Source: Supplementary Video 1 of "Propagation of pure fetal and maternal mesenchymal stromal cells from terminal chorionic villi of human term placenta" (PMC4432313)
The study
The authors dissect the tips of terminal chorionic villi from human placentas delivered at term by elective caesarean, mince them, treat them twice with trypsin, and test two culture protocols for isolating mesenchymal stromal cells. In Protocol 1, filmed here, the partially digested tissue pieces are washed and plated as explants on gelatin-coated plastic in medium with 10% serum.

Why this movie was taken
It is part of the basic description of the explant cultures (the paper calls the explants in culture spheroids). It is transmitted-light live imaging on an inverted microscope, a single greyscale panel with no fluorescent marker, so cell identity is not reported by colour. The dark, dense masses are the explants. The printed clock appears to run from 00:00 to 85:00, read as hours:minutes, so about 20 min per distinct frame; the digits are small and this reading is not certain. The day of culture at the start and the baby's sex are not stated. A scale bar is drawn at lower left, but its length is not given.

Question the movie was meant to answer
How do the explants and any cells around them behave over time in culture?

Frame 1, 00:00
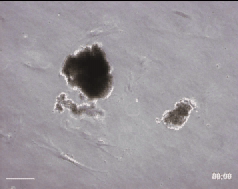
These explants are fragments of terminal villi, the placental branches where fetal capillaries run through a stromal core of mesenchymal cells, fibroblasts and macrophages under a covering of syncytiotrophoblast. In the placenta the stromal cells sit in collagenous matrix; trypsin is meant to strip much of the trophoblast and loosen that matrix. In explant cultures generally, stromal cells then grip the coated plastic through integrins, crawl out and divide, while syncytiotrophoblast, being post-mitotic, does not expand. The film asks whether cells leave the tissue, and also whether the tissue itself stays put, since crawling, contractile cells can pull on it.

At the start, one large explant is thick enough to block almost all light, with a ragged strip of tissue lying close beside it and a smaller, more translucent explant further off. Their rough, lobed edges fit partly digested tissue that has not rounded up into a smooth spheroid. The plastic is already occupied: thin, elongated cells lie flat around the explants, the clearest a long spindle below the large one. So the culture is probably days old, with attached stromal-like cells, although shape cannot prove identity and a single frame cannot show which explant they came from, or whether the pieces are firmly anchored.

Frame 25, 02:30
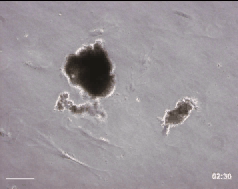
The smaller explant is the most active tissue here, and its margin behaves like living, adherent tissue. Its lower edge starts out smooth, carries a first spike by 00:40 and more by 01:10, and by 02:30 has one distinct process pointing away from the body, which has become narrower. Cells at the edge are probably pushing out actin-driven protrusions and testing the gelatin for grip, while contractility tightens the fragment. A flap of tissue swinging out could look similar, and no cell has visibly separated, so this is not yet outgrowth.

The large explant keeps its outline and shifts only slightly, but the tissue link between it and the neighbouring strip becomes more distinct. That could be cells or matrix strands spanning the gap, an early hint that the pieces are mechanically coupled.

On the plastic, the flat cell above the large explant draws in its long extension and becomes compact, while a spindle below becomes longer and better defined. The longest spindle hardly moves, so the attached cells are remodelling individually rather than migrating together.

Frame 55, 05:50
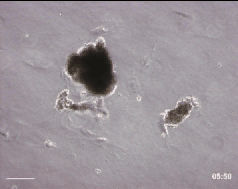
The attached cells are under tension, and the longest spindle now gives way. It stays stretched and almost still until 04:30, but 20 minutes later, at 04:50, it has already collapsed, leaving a compact, refractile cell along its former track and a smaller round body near the far end. Such a sudden collapse after hours of stability suggests that adhesions at one end failed and actomyosin contraction recoiled the cell. The smaller body could be a torn-off tail, a second cell that had overlapped the first, or passing debris. Division is less likely, because the two bodies are unequal and far apart.

The small explant's process thins into a strand with a rounded body at its tip, still tethered. This fits a cell pulling away from the tissue, though a stretched flap or bleb remains possible.

The neighbouring strip straightens, and its link to the large explant narrows into a distinct column while the gap around it clears. A second, very faint strand spans the gap at the strip's far end from about 04:10. This strengthens the case for mechanical coupling, probably by contractile cells or matrix strands, but the two pieces have barely moved closer.

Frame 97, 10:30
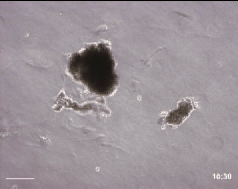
The large explant and its neighbouring strip are becoming linked at more than one place. The hair-thin strand from the large explant's lower flank to the far end of the strip, barely visible before, becomes distinct from about 06:30, and the strip's end is drawn into a point toward it by 10:30. A straight strand with a peaked anchorage suggests tension, probably from a stretched cell or matrix fibre, yet the gap hardly closes. The large explant's upper knob sinks into a broader, flatter cap, consistent with its surface tightening, though tilting could contribute.

The small explant withdraws its process, which shortens from about 08:10 and leaves a rounded body at the margin by 10:30. This weakens the earlier reading of a cell pulling away: the protrusion probably lost its grip and recoiled.

On the plastic, the compact refractile cell below the strip looks flatter, while a cell beside the large explant extends into a clear spindle. The attached cells are still cycling between contraction and spreading, and no cell has clearly left an explant.

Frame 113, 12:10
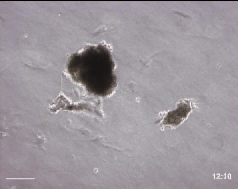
The strip is being pulled taut between its attachments. Its wavy body straightens, and its near end, a lumpy mass at 10:30, draws down into a point by 11:50, continuous with the link to the large explant. Smooth, inward-curving edges between pointed corners are what contractile tissue adopts when held at a few sites, so actomyosin in stromal-like cells is probably tightening it. The hair-thin strand at the other end stands out as a straight line, supporting tension, although slight refocusing could sharpen it. The gap still does not close, so adhesion to the plastic probably balances the pull, and the contraction reshapes the strip instead of moving it.

The small explant narrows the flat, paddle-like tissue at its end into a short, pointed process, while the rounded body left by the failed protrusion stays on the margin beside it. Its edge is probably probing again at a neighbouring site.

The attached cell above the large explant flattens and elongates, and a long, thin spindle below the strip becomes more continuous. No cell clearly leaves an explant.

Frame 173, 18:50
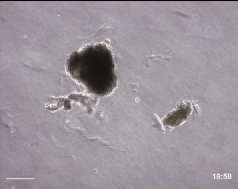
The balance holding the strip in place now fails, and the strip folds up against the large explant. The peak at its far end rounds off by 14:30 and the strip goes from taut to wavy. The hair-thin strand dims but can still be traced along the same straight path to 18:50, so it probably went slack or slid along the strip instead of snapping. The body stays nearly in place until about 16:30. Over the next two hours or so its middle arches across the gap, meeting the large explant's underside by 18:50, while its near end withdraws from its former corner and leaves small refractile remnants on the plastic. This slow-then-fast course fits contractile cells pulling until adhesions yield. The large explant hardly moves, suggesting it is more firmly anchored or simply bulkier. Contact is not yet fusion, and overlap in height is possible.

The large explant's upper corner gives the first good candidate for a departing cell. A refractile body sits on the rim at 15:10, stands off it by 17:50 and is separated by a narrow gap at 18:50, as expected of an edge cell gaining its own hold on the plastic.

The small explant becomes smoother and more compact, while thin processes lengthen at both ends; none has clearly detached.

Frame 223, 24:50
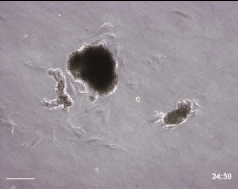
The strip's contact with the large explant does not become fusion. The strip stays held at its lumpy middle and far end, while its other arm, apparently freed from the plastic, works like a hinge. The arm curls, and its tip breaks from the explant's underside by about 20:10; it then unrolls from about 21:30, brushes the explant's flank between 22:10 and 23:50, and straightens away from it by the end. Uneven contraction along the arm, or recoil as its remaining links fail, would explain this reversal.

A small rounded tissue piece remains beside the large explant, torn from the arm as its tip separates. Thin, straight strands, exposed as the arm leaves, run in angular paths between this piece and the explant, so stretched cells or matrix fibres probably still carry tension there.

The large explant now appears to release cells. The body that stood off its upper corner flattens from 20:30 into a separate, elongated cell by 21:10 and stays on the plastic. Along the adjoining flank, refractile prongs on the rim at 19:30 are followed by flat, elongated cells just outside it from 19:50. This favours outgrowth, although a cell hidden under the rim at first would look similar.

The small explant replaces its straight edge process with a tuft of short projections, while the fan at its opposite end shrinks.

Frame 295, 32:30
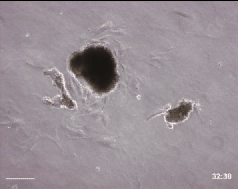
The large explant takes back the torn piece of tissue, and elongated cells gather around its base. The piece holds its distance until about 25:50, develops a short neck to the explant by 27:10, then shortens into a pointed bump at 31:10 and is no longer distinct by 32:30. Contractile cells in the neck probably reeled it in, a small-scale version of the coupling that failed with the strip. It has merged in outline, though it could be tucked underneath.

The angular strands there collapse by about 29:10, and fine, radially aligned processes take their place along the explant's underside. At the upper corner, the cell that separated earlier lies farther from the rim by 27:10, and more spindles line the opposite flank by the end. Together these support outgrowth, but resident cells converging on the tissue could add to them.

The strip's arm stays put while its middle tapers into a smooth-edged point, so it is probably re-anchored and under tension again.

The small explant's tuft resolves into one long process, probably a spreading cell still attached, and a rounded bleb or cell persists on its lower edge from 28:30.

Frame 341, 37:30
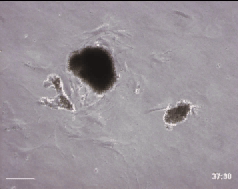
The strip and the large explant become coupled again, now through a network of thin cells or strands instead of bulk tissue. The strip's middle sharpens into a fine corner, and a faint line from that corner becomes a clear arc to the large explant's lower tip by 37:30. Smooth curves ending on a pointed corner suggest tension, supporting the idea that the strip is re-anchored, while the gap again stays open. Its free arm shortens and hooks over late in the interval, probably by contraction.

The bright rim along the large explant's underside breaks up into a mesh of processes and small refractile bodies, one rounded body standing out at 33:50. Cells spreading from the rim would explain this and strengthen the case for outgrowth, but resident cells or matrix pulled from the tissue remain possible. Other refractile bodies appear on its upper flank from 34:50; rounded cells, blebs or shed debris all fit.

The small explant becomes more evenly oval. Its long process thins but holds, and its bleb shrinks to a ragged remnant, making a healthy emigrating cell less likely.

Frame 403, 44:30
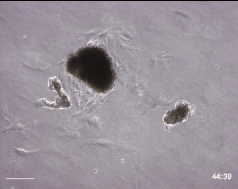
The strip loses its grip on the cell network, while the network survives. The strip's corner is sharp until about 39:50, then blunts by 41:10 and draws back into a rounded end, probably because its adhesions failed and contractile tissue recoiled. The thin strands do not collapse with it. They reorganise into distinct spindles, and by 44:30 a bundle runs from the large explant's lower tip past the strip's former corner. So they are probably cells with their own hold on the plastic, which weakens the matrix-strand reading and the idea that the strip kept them taut.

Spindles also spread farther from the large explant's upper flank, where a cell had already left the rim, and a fine process lengthens from its side knob from about 41:10. Outgrowth looks more likely, though resident cells could contribute.

The small explant's long process becomes a flat spindle that looks largely separate from its edge from about 38:30, this explant's first candidate for a departing cell, although a faint link may remain. The tuft at the opposite end retracts.

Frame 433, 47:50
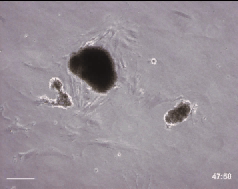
The large explant is now surrounded by an increasingly ordered sheet of spindle cells, probably because neighbours align along shared lines of tension. On its upper flank they converge into a fan, while others line its far side. Underneath, the bundle that ran past the strip's corner shortens and the spindles gather into tracts converging near that corner. The persistence of this pattern without a firm grip from the strip supports cells with their own adhesions.

The strip draws its free arm into a rounded knob on a narrow neck, while its middle thickens, which fits contraction winning where attachment is weak.

Beyond the large explant, a flat, spread cell pulls in and rounds up where it lies. It is barely visible until 45:50, a short refractile spindle on the same spot at 46:10, and a sphere by 46:50 that persists. Rounding in place fits either entry into mitosis or loss of adhesion, and no daughters appear.

The small explant's candidate emigrant broadens, yet a fine line still reaches the tissue edge, so its separation was overstated earlier.

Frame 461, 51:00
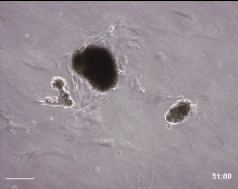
The round cell beyond the large explant regains its grip and flattens. It stays spherical until 48:30, is spread and asymmetric at 48:50, and by 50:00 only a faint, flat form remains on the same spot. It has been rounded for about two and a half hours, and a single flat body follows, with no second one beside it. Temporary loss and recovery of adhesion therefore fits better than division, though a failed or out-of-focus mitosis cannot be excluded.

On the large explant's upper flank, cells round up briefly at several points along the spindle tract. A refractile patch stays against the tissue until 50:20, a separate rounded body shows farther out at 49:30 and 50:00, and another stands near the fan's tip at 51:00. Because the first two are present together, these are probably different cells rounding in turn, not one cell travelling outward. Underneath, the compact bundle loosens and spindles fill more of the gap, so the attached cells are probably redistributing.

The large explant's side knob draws in slightly and the strip's middle slims, consistent with continued contraction. The small explant becomes smoother, its candidate emigrant still apparently tethered.

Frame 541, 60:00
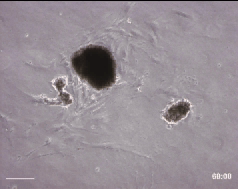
The large explant is rounding up while the cell sheet around it spreads. Its side knob holds until about 56:40, then its notch fills in as the body shortens by about 7%, probably because surface contraction and tissue cohesion are smoothing out the lobe. On its upper flank the cell near the fan's tip becomes a sphere at 51:40 and flattens back into the spindle tract by 52:20, a brief rounding without resolved daughters. The compact fan then loosens into a broader field of flatter spindles, consistent with migration, and another round body appears farther out from 59:40.

Underneath, a refractile bar on the explant's edge at 55:20 sends out an arm, from which a body separates by 56:20. The body stands clear of the rim at 57:00 and lies a little farther into the spindle sheet as a round cell by 58:20, then stays there. This is a good candidate for a cell leaving the tissue, though one already lying under the rim would look the same.

The strip extends a pointed process from its corner from about 52:00 and loses it by about 58:00, another failed grip.

The small explant's margin turns ragged, and its candidate emigrant loses its clear tether, so it has probably separated or retracted.

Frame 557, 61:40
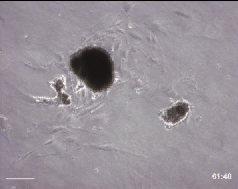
A cell in the sheet beyond the large explant's upper flank very probably divides. A flat, elongated cell pulls in at 60:20, is compact by 60:40 and spherical at 61:00, and at 61:20 two equal, parallel bodies lie where it stood, still side by side at 61:40. Rounding within an hour followed at once by two matched cells is what mitosis looks like in transmitted light; without a DNA marker, a folded single cell is not strictly excluded. Division may therefore supply some of the growing sheet.

The large explant's underside is again producing cell-like protrusions. A small refractile cluster at the edge at 60:20 opens over the next hour or so into a branched body with several arms by 61:40, as expected of a cell at the tissue margin spreading by actin-driven protrusion. It still touches or nearly touches the rim, so it has not clearly left. The rounded emigrant candidate stays at the same place just off the rim and only changes from a sphere to an irregular patch, so it has neither moved on nor spread into a spindle.

Below the strip, a refractile cell body flattens into a long spindle after 60:40, probably by regaining adhesion. The strip and small explant change little.

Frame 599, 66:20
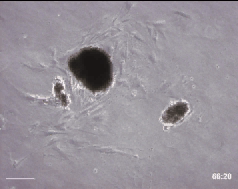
The large explant's underside keeps feeding, or drawing in, flattened cells. The branched body stays against the rim, simplifying to a forked shape by 63:20 and a compact tuft by the end, while thin processes and spindles run nearly parallel across the gap to the strip. The emigrant candidate at the lower tip is round again by 64:00, holds its place just clear of the rim and fades. It has now stayed compact for about eight hours since 58:20 without spreading, so it probably adheres poorly and is no healthy emigrant. The explant's side knob sharpens slightly as spindles converge there, perhaps tugging on it.

In the upper sheet, the two matched cells separate slightly and lengthen into spindles, which supports the division reading. A nearby round cell shifts a little and is last distinct at 65:40; flattening or detachment fits. Far below the strip, a long spindle's outer end becomes a separate, three-armed cell by 64:00, probably one of two overlapping cells pulling apart.

The strip's middle slims and straightens, and its arm thins, consistent with contraction. The small explant also smooths into an oval, losing its pointed end, while the bleb persists.

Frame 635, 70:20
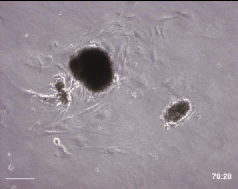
The strip and the large explant are coupled again, this time through a cell-like bridge at the strip's waist. By 67:40 a process crosses the gap to the explant's rim, and by 70:20 it is branched, while the waist pinches the strip into two lobes. Its changing shape fits a spreading cell better than a passive matrix fibre. The strip also extends a thin process from its lower end onto the plastic, yet the gap stays open, so any pull is still balanced by adhesion.

On the large explant's far lower flank, an edge body enlarges from about 67:00 into a protruding refractile cell with fine processes, another candidate for outgrowth still touching the rim.

Attached cells still lose grip abruptly. The three-armed cell far below the strip holds its shape until 69:20, and one frame later, at 69:40, only a round body and a smaller fragment remain. A second cell, nearer the strip, starts to pull in at 70:00 and is rounded with a long tail at 70:20. Mitotic rounding or detachment could explain either; neither shows daughters.

The small explant keeps its oval form, its bleb now rounder. From about 68:20 a thin process again reaches its upper margin, either a returning link to the earlier candidate cell or a new extension.

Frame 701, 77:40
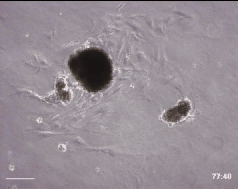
The large explant's far flank shows how misleading a single spindle can be. Its refractile edge cell pushes a process straight outward by 71:00 but draws it in by 74:00. Meanwhile a round cell appears just beyond the rim at 73:40, and at 74:20 it opens into an elongated cell that becomes a long spindle reaching the rim by 75:00 and persists to 77:40. So the clearest outward spindle here probably comes from a cell already outside the tissue that rounded or settled and then spread, not from the edge cell. Above and below the explant the spindle sheet looks denser, through migration, division or both.

The strip's bridge breaks into small bodies by 74:00 and re-forms higher up by 76:20, so this coupling is dynamic, probably cellular. Its lower process retracts, while its arm's base spreads into a web.

The small explant bends from about 71:20 and is kidney-shaped by 77:40, with a thin process running from its upper end and new ones on its side, probably uneven contraction against fresh attachments.

Below the strip, the tailed cell loses its tail and stays round for over six hours, as does a second cell present from 71:20. That is too long for ordinary mitosis, so lost adhesion or death is likelier.

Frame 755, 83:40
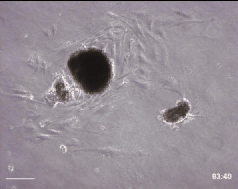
The strip seems to be loosening into a mat of cells. Its bright, taut arm loses continuity between about 79:40 and 80:40, and by 82:40 a compact refractile body lies along its former course, probably a cell or remnant left when the arm's adhesions failed. The strip's dark core then slims and becomes more translucent, while a broad, granular web persists at its base and the mesh toward the large explant thickens. Cells spreading out of the strip would explain this, though contraction or tissue loss could also thin it.

The large explant's side knob merges into a smooth, tapered outline by 83:40, consistent with surface tightening. On its far flank, a refractile body higher on the rim at 78:40 to 80:40 flattens into a thin, bright band by 81:40. If this is the earlier edge cell, it has spread along the tissue surface and not outward, so this site gives no outgrowth. Above, spindles sharpen into curved, parallel tracts, suggesting neighbour-guided alignment.

Below the strip, one long-rounded cell becomes smaller and irregular after 81:40. Respreading would weaken my death reading, but shrinkage remains possible; the other stays rounded. The small explant keeps its kidney shape and processes.

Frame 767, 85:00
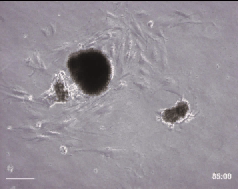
The strip is pulling itself taut again rather than simply dispersing, so my loosening reading was too strong. Its lower edge bows at 84:00, straightens by 84:20 and stays straight, lengthening into a sharper corner by 85:00, while its core narrows, its opposite end gathers to a peak and the granular web at its base shrinks. Renewed actomyosin tension between a few adhesive points would explain this. The mesh toward the large explant also compacts, but the gap stays open, so adhesion probably still balances the pull.

In the upper sheet, a refractile round body appears only at 85:00. It could be a cell rounding for mitosis, one losing its grip, or one drifting in; the film ends too soon to tell.

The small explant's side process shortens and its waist is more sharply notched. The large explant holds its place, so the film ends with anchored, contractile tissue amid motile spindles, which probably come in part from outgrowth and in part from cells already on the plastic.

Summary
Villus explants grip gelatin-coated plastic at a few sites, while stromal-like cells attach, spread, contract and lose grip. Actomyosin pull and adhesion probably set the balance.

The large explant stays nearly in place but changes from a ragged, lobed mass (00:00) to a smooth, rounded one, its side knob shrinking from about 56:40 and merging by 83:40. The neighbouring strip is stretched taut by 12:10, folds against the large explant by 18:50, then swings away by 24:50. Later it couples to it through thin, changing, probably cellular bridges and pulls taut again by 85:00, never clearly fusing. The small explant repeatedly extends and withdraws edge processes, becomes oval, then kidney-shaped by 77:40.

Only scattered flat cells are present at first. At the large explant's upper corner, a body stands off the rim by 17:50 and becomes a separate, elongated cell by 21:10. Spindles gather at the base by 32:30, extend farther by 44:30, and form broad, aligned tracts by 66:20 that are denser at 85:00. Migration, division or both could supply them.

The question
Largely, for behaviour; only partly, for origin. The explants stay attached and change shape, and the tissue pieces pull on each other; 00:00, 18:50, 44:30 and 85:00 show this. The surrounding population clearly grows, most around the large explant, where cell texture on the far side covers about 36% of the nearby plastic at first and 71% at the end, against about 9% and 15% around the small one; some of the starting value is the optical halo of the dark tissue. Cells elongate, round up, respread and align. Outgrowth is favoured by the upper-corner cell followed from rim to plastic (15:10 to 21:10) and by the body leaving the underside (55:20 to 58:20), although the latter never spreads and a cell first hidden under the rim cannot be excluded in either case. Cells were already present at 00:00, and at least one outward spindle (75:00) came from a round cell already outside the tissue. One division is very probable (61:00 to 61:20). Other rounded cells respread singly within about two and a half hours or stay round for many hours. Without markers, the film cannot show whether the spindles are mesenchymal stromal cells, or fetal or maternal; maternal cells are a recognised problem in placental cultures (PMC4618923).

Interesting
Spindles accumulate densely around the large explant but sparsely around the small one. The large explant may hold more viable stroma, release attractants, or simply have settled near more cells. The paper's companion movie also shows spindles spreading on all sides of a dense, dark explant. The difference here is clear; its cause is not. Label explants before plating, track cells, add EdU, and compare many explants matched for size.

The large explant rounds up while cells accumulate around it. Surface contraction and tissue cohesion probably smooth it, although cell loss or settling could contribute. I am fairly confident of the shape change, less of the mechanism. Test with blebbistatin and three-dimensional imaging of volume, actin and viability.

The strip alternates between slow tightening and sudden release (12:10 to 24:50, 41:10), suggesting stick-slip: contraction builds until adhesions fail. I am moderately confident. Traction-force microscopy on gelatin-coated gels, laser cutting of single links, and myosin or integrin inhibition would separate active pulling from passive recoil or drift.

